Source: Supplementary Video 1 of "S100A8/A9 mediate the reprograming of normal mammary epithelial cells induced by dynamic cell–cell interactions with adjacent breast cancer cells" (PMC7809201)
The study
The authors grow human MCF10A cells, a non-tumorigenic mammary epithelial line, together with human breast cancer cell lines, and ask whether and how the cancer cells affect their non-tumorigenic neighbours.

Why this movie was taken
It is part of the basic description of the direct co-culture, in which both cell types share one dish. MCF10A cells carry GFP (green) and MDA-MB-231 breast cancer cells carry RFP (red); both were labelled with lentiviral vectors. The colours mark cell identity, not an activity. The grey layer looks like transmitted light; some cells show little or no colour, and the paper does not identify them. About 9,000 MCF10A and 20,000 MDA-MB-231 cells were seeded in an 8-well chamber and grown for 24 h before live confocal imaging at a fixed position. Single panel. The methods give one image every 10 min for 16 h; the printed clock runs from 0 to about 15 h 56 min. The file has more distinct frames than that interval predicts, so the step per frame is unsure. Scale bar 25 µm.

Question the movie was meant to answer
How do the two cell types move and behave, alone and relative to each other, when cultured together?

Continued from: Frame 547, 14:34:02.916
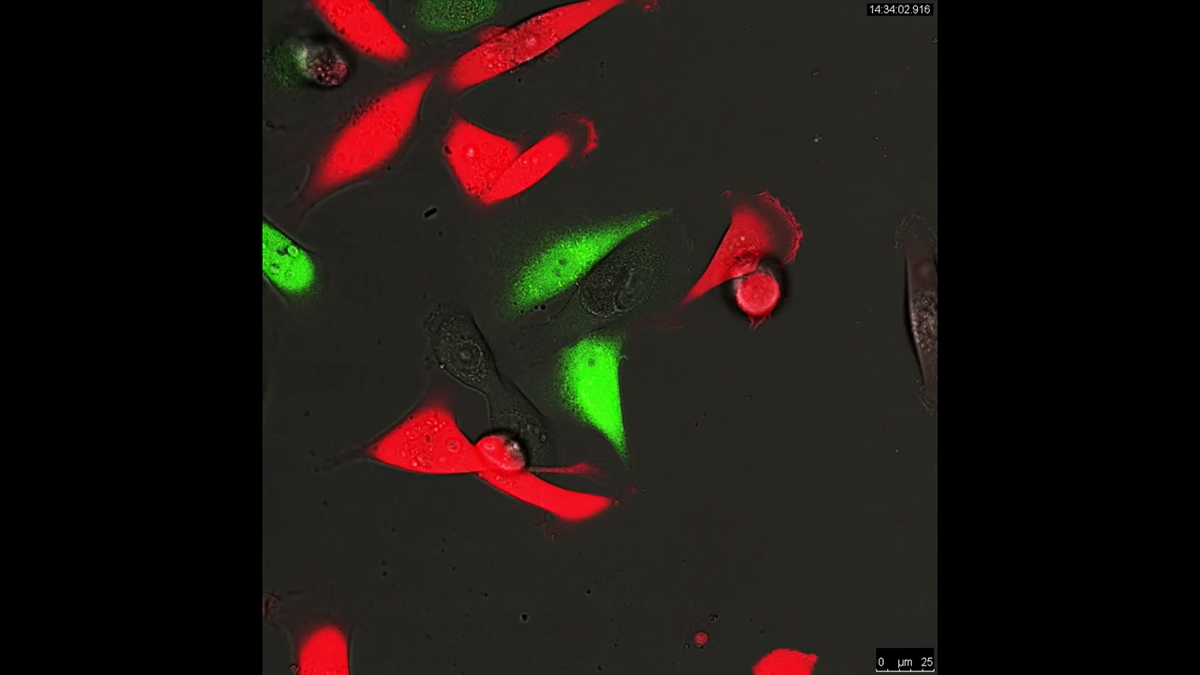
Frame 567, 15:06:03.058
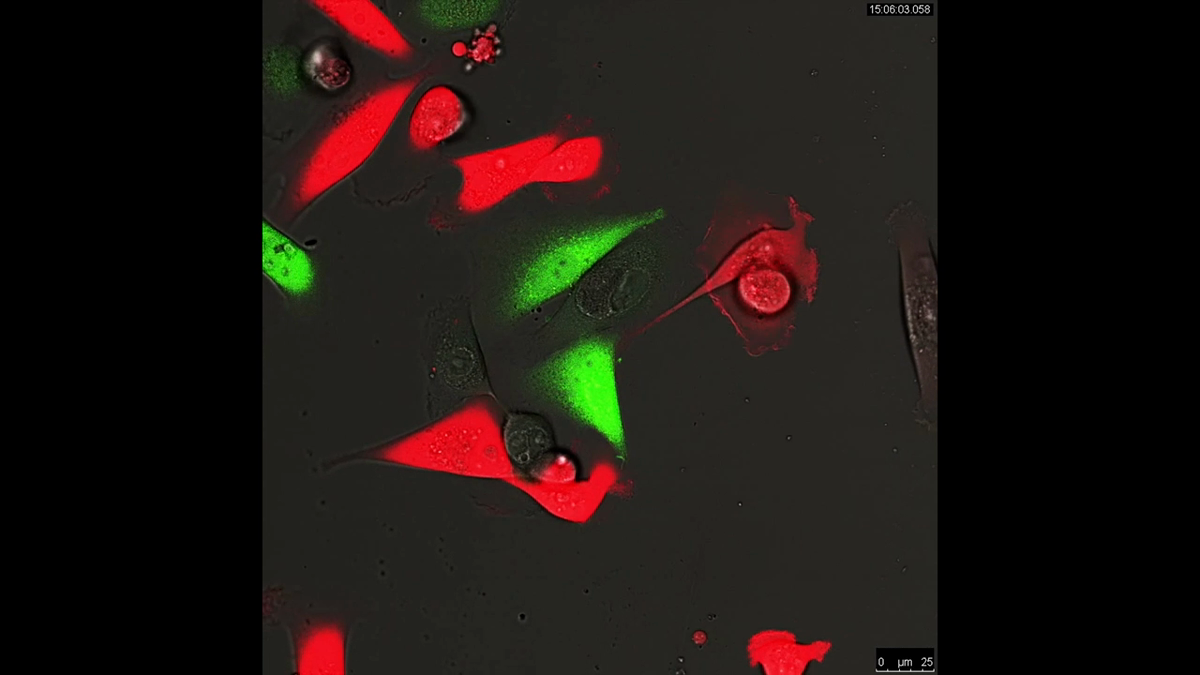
The former fan cell's round partner respreads, so both presumed products are alive, strengthening abnormal division after mitotic delay over death. Ruffles at 14:38 become a broad RFP-positive lamella by 14:44, and by 15:06 sheets surround the still-rounded body. Overlap hides which cell owns each sheet, so incomplete cytokinesis remains possible. Its sibling draws out a thin tail to the island, probably still anchored there.

In the upper cluster, the small RFP-positive fragment left after the strand broke is still flat beside the MDA-MB-231 spindle at 14:57, then balls up and blebs by 15:00; the spindle itself collapses into a ball by 15:04. The fragment's blebbing is not evidence that a whole cell is dying: in other work, anucleate fragments cut from Dictyostelium and leukocytes also bleb vigorously [PMC4552846]. Lost adhesion could explain both collapses. The neighbouring cell advances a thin, RFP-poor lamella.

Below the island, the round MDA-MB-231 body moves about 25–30 µm toward the lower MCF10A tip and shrinks to a dome while the sheet under it thickens, so its cytoplasm is probably passing into a sheet of the same cell. The second unlabelled daughter rounds again from 15:00, tethered to its flattened sister; contraction is likelier than mitosis four hours after division. Both island MCF10A cells stay put.

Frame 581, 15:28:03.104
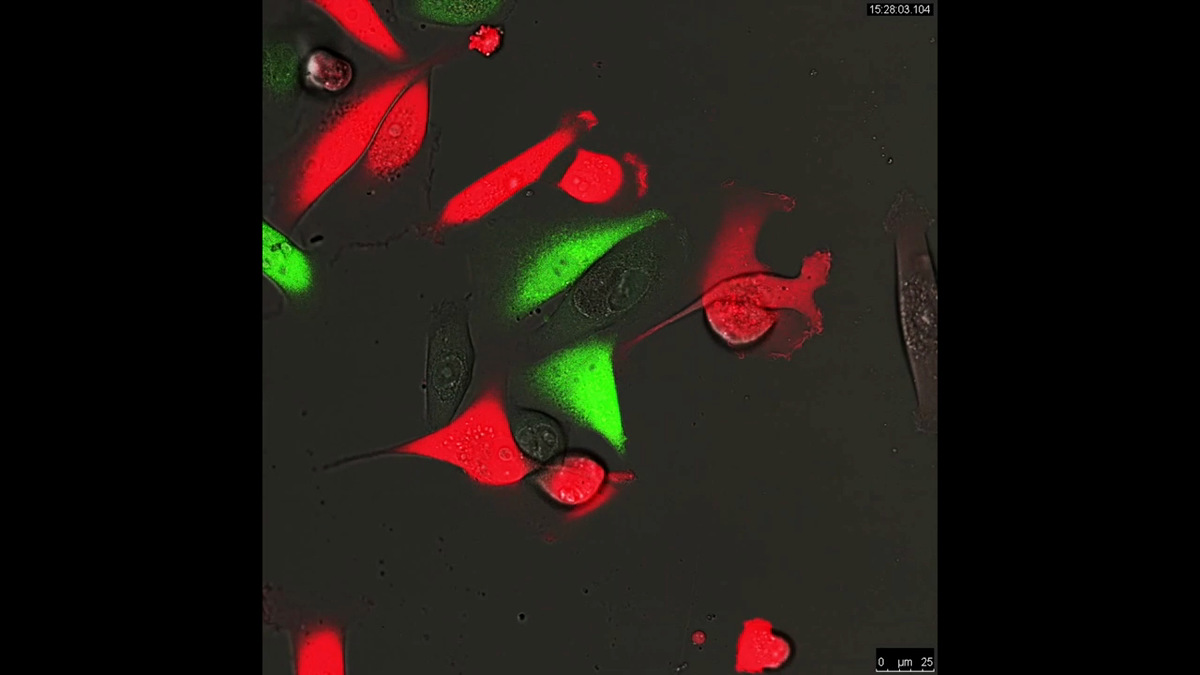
Contraction is proving reversible across the culture. In the upper cluster, the MDA-MB-231 cell that balled up respreads from 15:14 along its neighbour's flank, nucleus visible again, so adhesion loss fits and mitosis does not. The small fragment does not recover: it compacts into short blebs without scattering, as might be expected if it has no nucleus.

The two MDA-MB-231 cells above the island peel apart, a gap opening from about 15:20. One narrows into a spindle while the other shortens behind a ruffle on its free side, as if opposed traction broke a weak contact.

The unlabelled sisters' tether is lost by 15:14; one narrows, and the other flattens slightly by 15:28, supporting contraction over mitosis. Below, the round RFP-positive dome sinks into its sheet between 15:12 and 15:18, leaving one cell, which supports the single-cell reading. This cell then rounds again by 15:28 over what is left of the sheet.

The former fan cell's products stay overlapped: sheets split into two arms as the round body moves about 15–20 µm toward the anchored tail. Both island MCF10A cells hold position.

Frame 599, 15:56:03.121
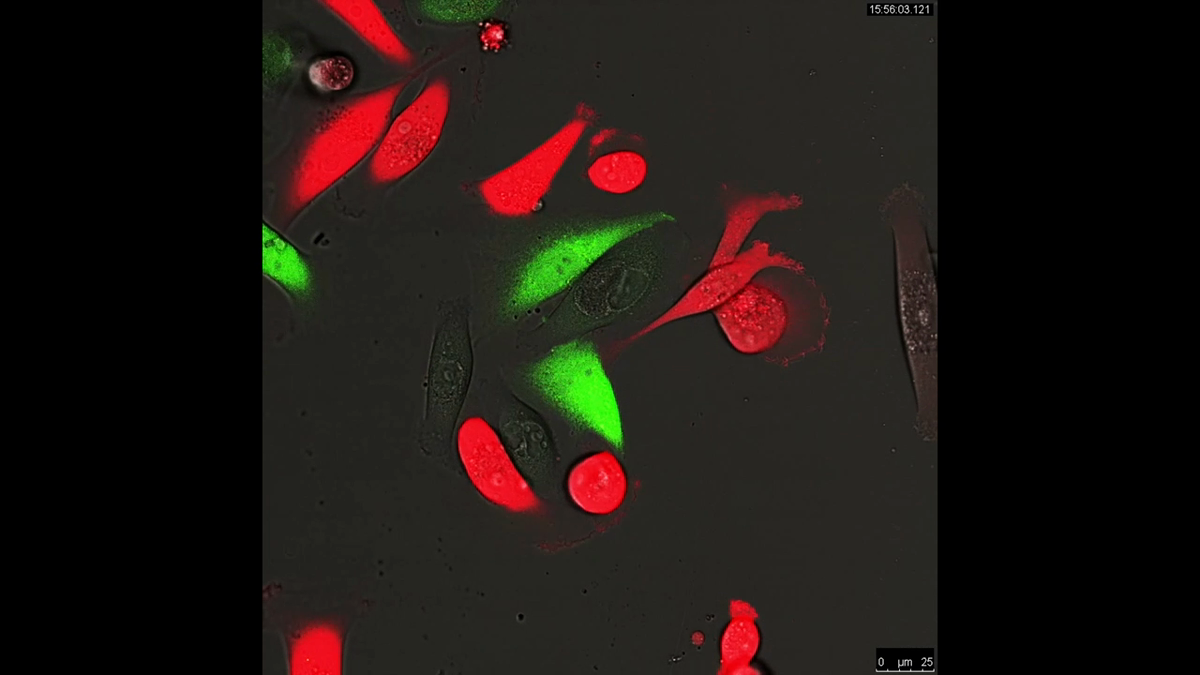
The MDA-MB-231 cell wedged between the unlabelled sisters releases its adhesions in sequence: its long outer tail collapses between 15:32 and 15:42, then the arm between the sisters by 15:52, leaving an oval cell. Its rounded MDA-MB-231 neighbour absorbs the last of its own RFP-filled sheet by about 15:45. A separate thin, ruffle-edged lamella now runs from the oval cell's lower end past this neighbour and probably belongs to the oval cell. Front assembly with myosin-driven rear release fits. The second unlabelled daughter elongates and flattens, confirming reversible rounding.

The former fan cell's products become distinguishable: one is a spindle with its own nucleus and a tail to the island, the other a round body behind a broad lamella. This strengthens delayed division, although a hidden bridge remains possible.

Above the island, one MDA-MB-231 cell retracts its rear, while its neighbour moves its ruffle to another flank. The blebbed fragment stays compact and does not respread.

The lower MCF10A cell slightly draws in one corner near the tail, but both island MCF10A cells stay put. In this field, cancer cells repeatedly contact and leave them without lasting attachment or avoidance.

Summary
MCF10A and MDA-MB-231 cells share open substrate but use adhesion differently. The two island MCF10A cells change shape, yet stay in place for 16 h: the upper one's GFP footprint roughly halves by 3:30 and partly recovers, and the lower one's falls by about a third by 3:50. At the field's edge another MCF10A cell blebs in five bursts, the last at 4:24–4:28. MDA-MB-231 cells repeatedly build ruffling fronts, stretch and release their rears, probably through actin assembly opposed by myosin contraction. Long tails collapse within minutes (by 0:44; after 1:18; 10:28–10:32), while fronts advance and reverse more slowly. One cancer cell slides along the lower MCF10A cell (3:00–3:44), leaves by 5:10 and returns toward the island by 7:44. Its strand then crosses the island, straightens at 11:12–11:18 and is lost by 12:10, probably leaving its severed front behind as a fragment. An unlabelled cell divides at 10:46–10:56 and its daughters respread. Two long-rounded MDA-MB-231 cells elongate, lobe violently and appear to yield living pairs (3:02–6:16; 11:36–15:06). The round neighbour of the second cell stays separate throughout, so it does not confuse that assignment.

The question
The movie answers partly. MDA-MB-231 cells migrate mostly singly, switch polarity often and make brief contacts. The island MCF10A cells keep a loose cluster and travel little; the faint upper MCF10A pair flattens and elongates early. Encounters at 3:00–5:10, 8:06–9:30 and 13:00–15:56 show cancer cells touching or nearly touching MCF10A cells, departing and returning, without stable attachment or lasting avoidance. MCF10A responses are small. The lower cell's corner withdraws after 3:12, but about a fifth of its footprint had gone before that contact. No MCF10A cell is seen invaded, displaced or killed. With few MCF10A cells, one field and no separate cultures, the movie cannot show whether either type changes the other's behaviour.

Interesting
1. Two MDA-MB-231 cells stay round for at least 3 h and nearly 8 h before splitting, whereas an unlabelled cell in the same field furrows about 30–45 min after rounding. Delayed, abnormal division is likely (moderate confidence; no chromatin marker). Light can prolong mitosis, but in RPE1 cells the reported change was from about 20 to 29 min [PMC10620154], far less than here. A chromatin reporter, reduced illumination and cancer-only cultures would test this.

2. The edge MCF10A cell's last four blebbing bursts (about 2:15, 2:58, 3:41, 4:26) come roughly every 43 min, while round inclusions grow from about 4% to 17% of its area by 5:10. Reversibility is clear; the cause is not. Recurrent cortical contraction or osmotic stress could explain it. Actin and membrane reporters, ROCK inhibition and MCF10A-only controls would separate these.

3. A weakly RFP-positive piece survives the strand's break, keeps its shape for almost 3 h, then balls up and blebs by 15:00. It is probably a migrating cell's front cut off from its nucleus (moderate-to-low confidence, because another cell covers the join). A nuclear marker and z-stacks would decide.

4. An unlabelled island cell holds a large round body beside its nucleus from 0:00 to 15:56: a persistent vacuole or an engulfed cell, as in entosis (low confidence). Z-stacks with membrane, DNA and LAMP1 markers would distinguish them.

